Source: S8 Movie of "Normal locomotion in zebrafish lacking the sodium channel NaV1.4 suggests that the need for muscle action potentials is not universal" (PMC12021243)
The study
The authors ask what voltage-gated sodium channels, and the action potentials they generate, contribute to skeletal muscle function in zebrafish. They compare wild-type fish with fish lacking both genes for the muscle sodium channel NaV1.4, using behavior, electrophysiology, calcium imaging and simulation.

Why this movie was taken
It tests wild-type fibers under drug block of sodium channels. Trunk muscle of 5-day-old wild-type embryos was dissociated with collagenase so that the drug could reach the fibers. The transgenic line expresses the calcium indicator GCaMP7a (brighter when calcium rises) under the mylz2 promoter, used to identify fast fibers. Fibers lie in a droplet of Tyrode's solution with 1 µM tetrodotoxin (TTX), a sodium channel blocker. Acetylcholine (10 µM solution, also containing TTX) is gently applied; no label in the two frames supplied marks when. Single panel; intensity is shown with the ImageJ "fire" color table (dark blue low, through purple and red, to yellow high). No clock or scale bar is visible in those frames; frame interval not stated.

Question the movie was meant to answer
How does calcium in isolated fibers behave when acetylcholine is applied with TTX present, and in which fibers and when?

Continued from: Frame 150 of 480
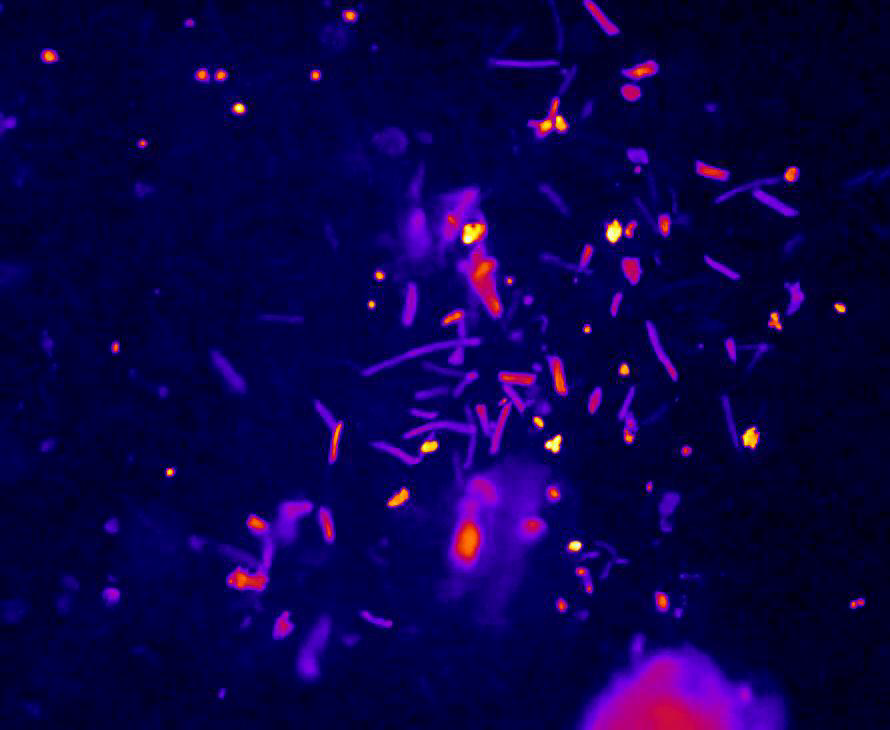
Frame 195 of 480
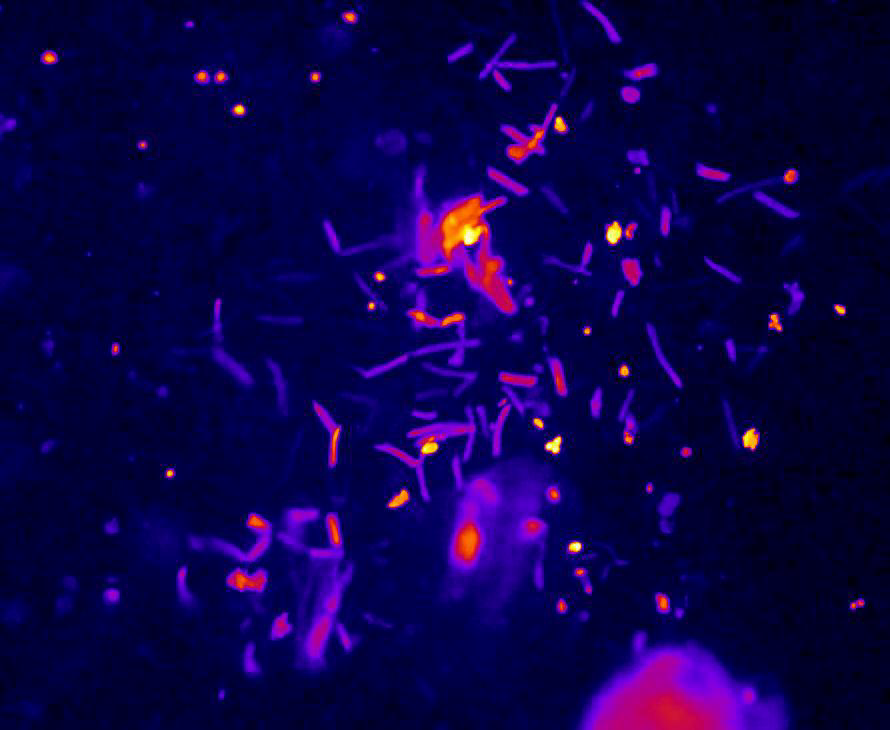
The acetylcholine response now spreads to the far-side fibers and into clumped tissue, while the first-exposed side relaxes. From about frame 158, new thin fibers gain GCaMP7a signal above the upper cluster; others beyond the center follow between roughly 173 and 195. They brighten gradually in place under TTX, again as expected of agonist spreading and depolarizing each fiber. Near the center, the pale rod whose calcium had begun to rise now responds strongly: it brightens by about two thirds and, after frame 165, shortens and folds. That is a contraction following a calcium rise, so this rod was working and simply late.

The upper cluster brightens steadily, strongest at 187–195, while largely holding position, so its packed fibers are probably raising calcium too. A far-side clump brightens later. Their delay may reflect slower agonist penetration. The pale sheet's core barely changes, nor do the isolated round bodies, which argues against a change in illumination.

Several early responders dim further, and one seems thinner, consistent with receptor desensitization and calcium re-uptake. Each fiber's calcium rise is thus long but not permanent, and the two phases cross the preparation in sequence.

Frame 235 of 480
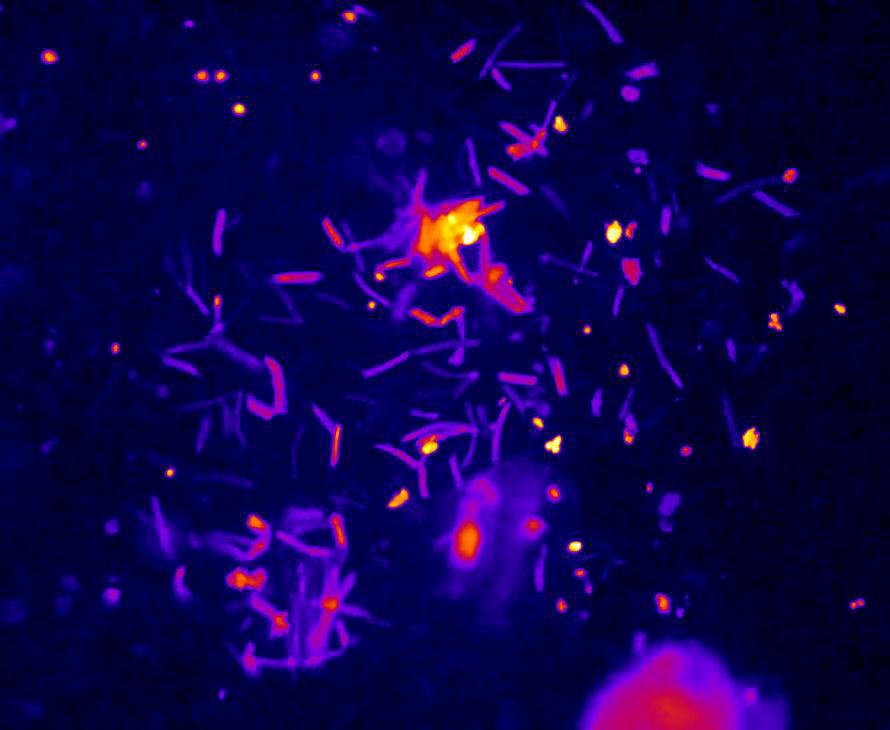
Acetylcholine's effect is now advancing across the far side, where previously quiet fast fibers raise calcium in staggered sequence under TTX. A curved fiber already faintly lit strengthens from about frame 202 and bends into a hook by about 215, probably as it contracts. A straight one nearer the center rises alongside it, from barely detectable at frame 195 to strong GCaMP7a signal by 215. A separate fiber at the curved one's lower end lights up by 215. More peripheral fibers follow, some only by 228–235. Most brighten in place over many frames without obvious shortening, so their calcium may stay below the level for strong contraction, or they may be held to the substrate.

The upper cluster brightens toward its far-side edge, and individual fibers emerge in the far-side clump by 215–228, supporting slow agonist penetration into packed tissue.

Meanwhile, several earlier responders dim. Above the upper cluster, one seems thinner and slightly longer, consistent with relaxation as the reticulum reclaims calcium. The isolated round bodies stay constant, so these opposite changes reflect the fibers themselves.

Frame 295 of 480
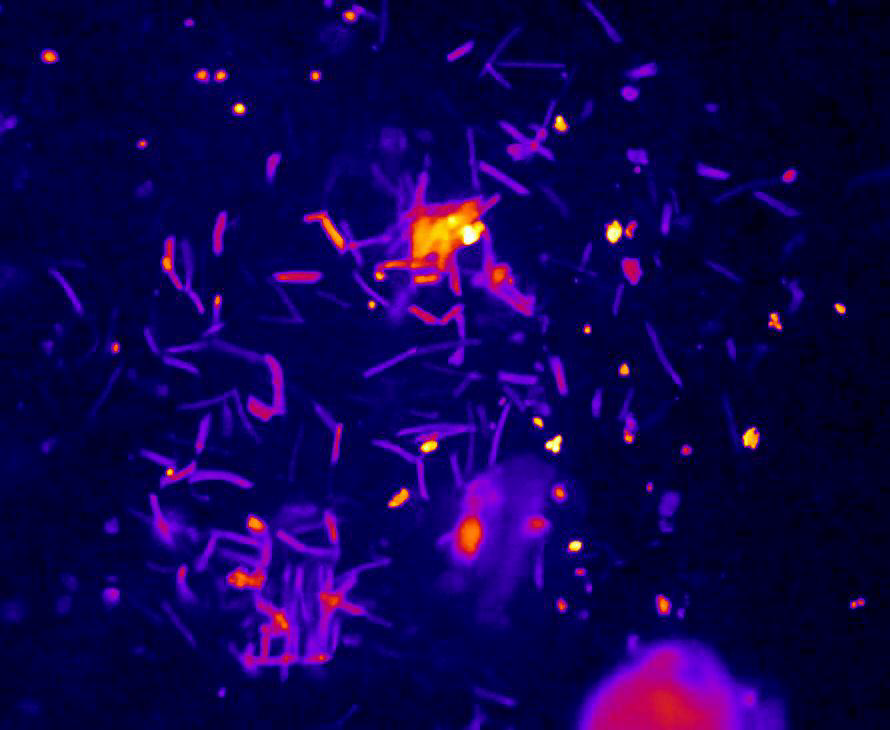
Acetylcholine's effect is now recruiting more far-side fast fibers under TTX, while fibers that responded earlier lower their calcium. One curved fiber above the far-side clump goes from barely detectable to clear GCaMP7a signal by frames 245–265. Another, farther up, is strong by 258 and still climbing at 275, and more peripheral ones follow by 265–275. Fibers around the clump's lower side and beneath the pale sheet appear only by about 285–295. This outward order again fits spreading agonist acting on each fiber's own receptors.

Not all the brightening is calcium. At frame 262 the whole far side steps up by nearly a fifth within a few frames, including isolated round bodies and empty background, while the first-exposed side barely changes; the step has mostly faded by frame 295. That is an uneven change in illumination or optics, so the sudden shared flash of the clump and upper cluster is not a coordinated release. Fibers that rose before it, or far more than their surroundings, remain real responders.

The upper cluster shows both phases at once: a fiber at its far-side edge brightens and its neighbor appears, while fibers facing the early responders dim. Beyond that edge, one fiber dims while becoming longer and thinner, so its contractile filaments are relaxing, probably as receptors desensitize and the reticulum reclaims calcium.

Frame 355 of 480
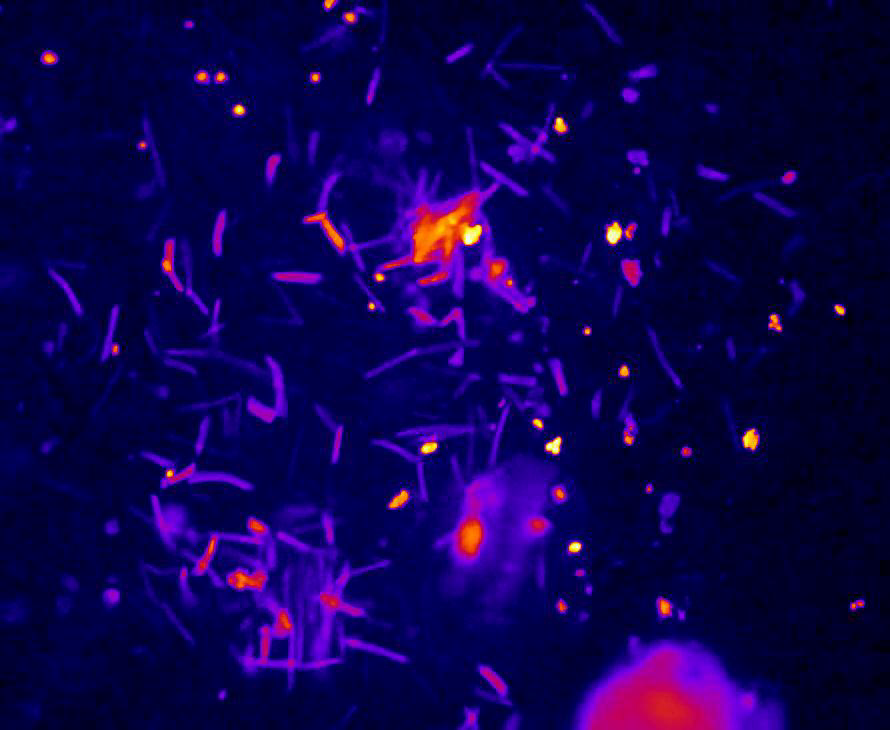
Recruitment by acetylcholine is tapering off, and more of the fast fibers are now lowering their calcium than raising it. The last responders are scattered at the margins. A curved fiber beside the upper cluster builds its GCaMP7a signal from about frames 305–315. By 325, others have lit up above that cluster, at the edge of the far-side clump and below it, and fainter, more peripheral ones follow by 335–355. Such late, scattered onsets fit agonist still diffusing outward under TTX, although less sensitive fibers could also respond late.

Behind them, the upper cluster's core shrinks and dims, and much of the far-side clump fades even as single fibers there switch on. The large curved fiber between them weakens along its length. A compact bright fiber nearby dims and seems to lengthen, as expected if falling calcium releases its contractile filaments. Receptor desensitization and reticular re-uptake probably drive this decline. The isolated round bodies stay bright, arguing against bleaching as the main cause and consistent with damaged cells that cannot clear calcium.

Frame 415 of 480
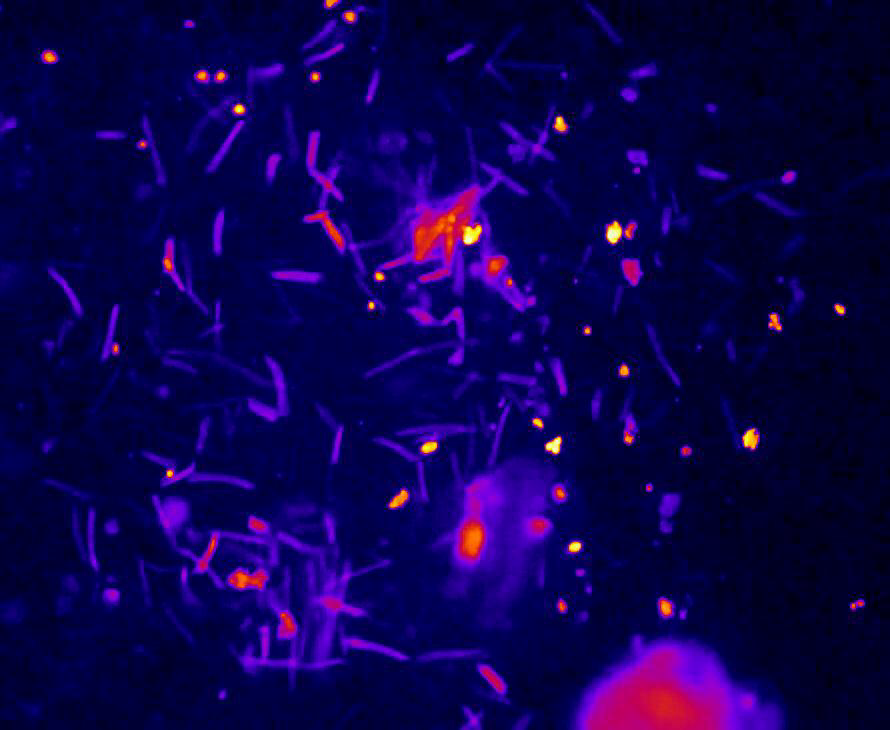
Acetylcholine is still recruiting outlying fast fibers under TTX, so the tapering I described at frame 355 is slower than I implied, while calcium keeps falling in the fibers behind them. Above the upper cluster, on its far side, one straight fiber goes from barely detectable at frame 355 to clear GCaMP7a signal by 385. Another, already faint, strengthens over the same frames. Beside it, a crossing fiber is bright by 385 and the nearby curved fiber no longer forms an arc, perhaps because a contracting neighbor pulled it. More fibers follow by 405–415, farther out, beside the far-side clump and beneath the pale sheet. Onsets this late and gradual still fit diffusing agonist and local receptor depolarization.

The upper cluster's core and much of the far-side clump dim further, and the large curved fiber between them weakens without clear lengthening, as expected of slow calcium re-uptake, probably with receptor desensitization. The isolated round bodies remain bright, so bleaching is again unlikely to be the main cause.

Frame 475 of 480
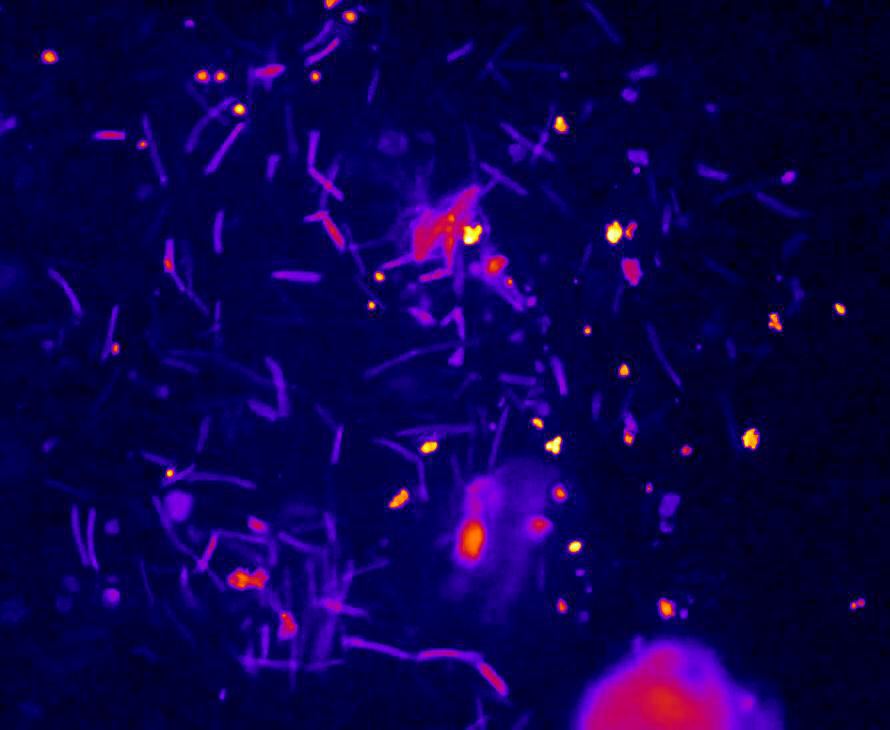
Acetylcholine is still switching on a few of the outermost far-side fast fibers under TTX, while most earlier responders keep lowering their calcium. A thin fiber on the outer side of the far-side clump, faint at frame 415, matches its already lit neighbor by about 445. A short peripheral fiber and the one beneath the pale sheet, both already visible, strengthen over roughly 435–455 and stay raised. None clearly shortens, so their calcium may be too low for strong contraction, or they may be attached.

The upper cluster's core, the angled fiber beside it and a bright fiber within the clump dim steadily with little change in outline, as expected of calcium re-uptake and probably receptor desensitization, while isolated round bodies stay bright. These fibers evidently raise calcium with TTX present, each on its own slow schedule. That fits receptor depolarization reaching CaV1.1's threshold, though GCaMP7a cannot separate reticular release from calcium entry through the receptors.

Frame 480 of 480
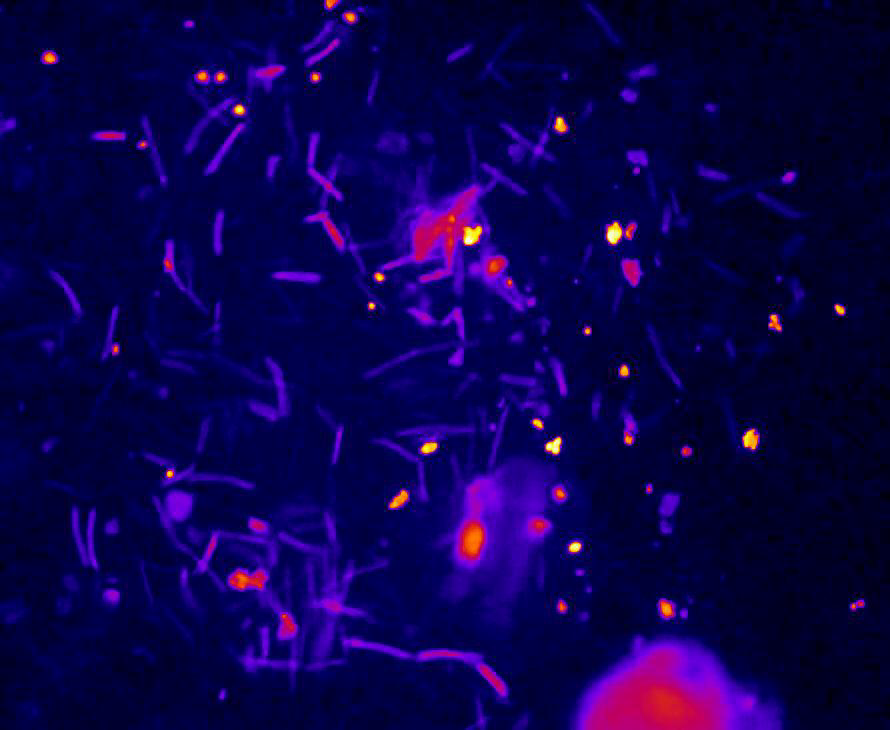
The fast fibers hold the calcium they had reached, and no further fiber clearly joins or relaxes over these last five frames. The upper cluster, the far-side clump and the outermost late responders keep both their GCaMP7a signal and their outlines, and small differences between cells are no larger than frame-to-frame flicker. That steadiness shows how slow the remaining process is: the decline I followed over some sixty frames is too gradual to see in five. Many responders therefore end the movie still above their resting calcium, perhaps because acetylcholine is still present and receptors desensitize only partly, or because re-uptake is slow.

Overall, fibers without action potentials, if the TTX block is complete, still raised calcium in sequence across the preparation, and some contracted. Receptor depolarization is the likeliest trigger, though this movie has no receptor-blocked or solution-only comparison to exclude an effect of flow.

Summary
In mammalian twitch fibers acetylcholine opens nicotinic receptors, the depolarization triggers a NaV1.4 action potential, CaV1.1 senses the voltage, and the sarcoplasmic reticulum releases calcium. Here TTX should remove the action potential. Times are frame numbers, because there is no clock.

The isolated fibers were quiet through frame 34. Movement of loose tissue from frame 35 probably marked solution flow. Three nearly invisible fibers then raised GCaMP7a signal at frames 41–45, and one shortened by about a quarter. Recruitment broadened by frame 101, when several fibers became short and very bright. It crossed the center by about 134–150, swept the far side mainly over 165–295, and was still adding peripheral fibers around 435–455. Each fiber brightened at its own time, most over many frames, as expected of spreading agonist; a few far-side cells rose early, so the front was not strict.

Behind this front, calcium fell slowly and some fibers lengthened, probably through receptor desensitization and calcium re-uptake. The fiber beside the brightest body had passed its peak by about frame 63 and had lengthened again by 101. Many fibers remained lit at frame 480. Bright round bodies showed no lasting response, consistent with damaged cells; a brief far-side brightening at frame 262 included them and empty background, so it was optical.

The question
Calcium rises in many isolated wild-type fibers during acetylcholine application despite TTX. It begins at frames 41–45 on the side first reached, spreads across the center by about 134–150, and reaches most far-side and outlying fibers between about 118 and 455. Comparing frames 1, 63, 101 and 295 shows this; frames 295 and 480 show the slow decline. Some fibers shorten, so the calcium can drive contraction.

The movie answers when and where clearly, but the cause only partly. Receptor depolarization reaching CaV1.1's threshold is likeliest. In adult zebrafish, densely spaced endplates should depolarize the fiber with little attenuation, and calcium transients evoked by field stimulation resist TTX [PMC12604801]. Fast-type receptors also appear less calcium-permeable than slow-type ones [PMC12646802], which makes direct entry a weaker explanation without excluding it. Application is unmarked, TTX block is not verified, and flow is not excluded.

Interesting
1. One long curved fiber lit first toward the early responders and about ten frames later at its other end (around frames 132–145), while a similar neighbor lit along its whole length within about three frames. Without an action potential, calcium release may stay local to activated receptors. Confidence is low, since focus, thickness or overlapping fibers could contribute. Test with focal acetylcholine puffs and fast line scans, with and without TTX.

2. Many fibers kept raised calcium for hundreds of frames, yet some lengthened again as it fell. Among about 150 segmented responding regions, the median kept a little over a quarter of its peak rise at the end. Partial receptor desensitization, incomplete CaV1.1 inactivation or slow re-uptake could set this duration. I am confident of the persistence, but not its cause. Test by washing out agonist, recording receptor current and membrane voltage, and using a faster indicator.

3. Staggered, slow onsets are not a signature of lost action potentials. In the companion movie of 3-day wild-type fibers, whose title mentions no TTX, fibers also light up one after another over many frames. Here, fibers reached later also tended to rise more slowly, from about 15 frames in early responders to about 65 in the latest. Agonist diffusing and thinning with distance could set both the order and the speed. Confidence is moderate, because age, flow and perhaps frame rate differ between movies. Test with a dye in the acetylcholine solution and matched, rapid application with and without TTX.

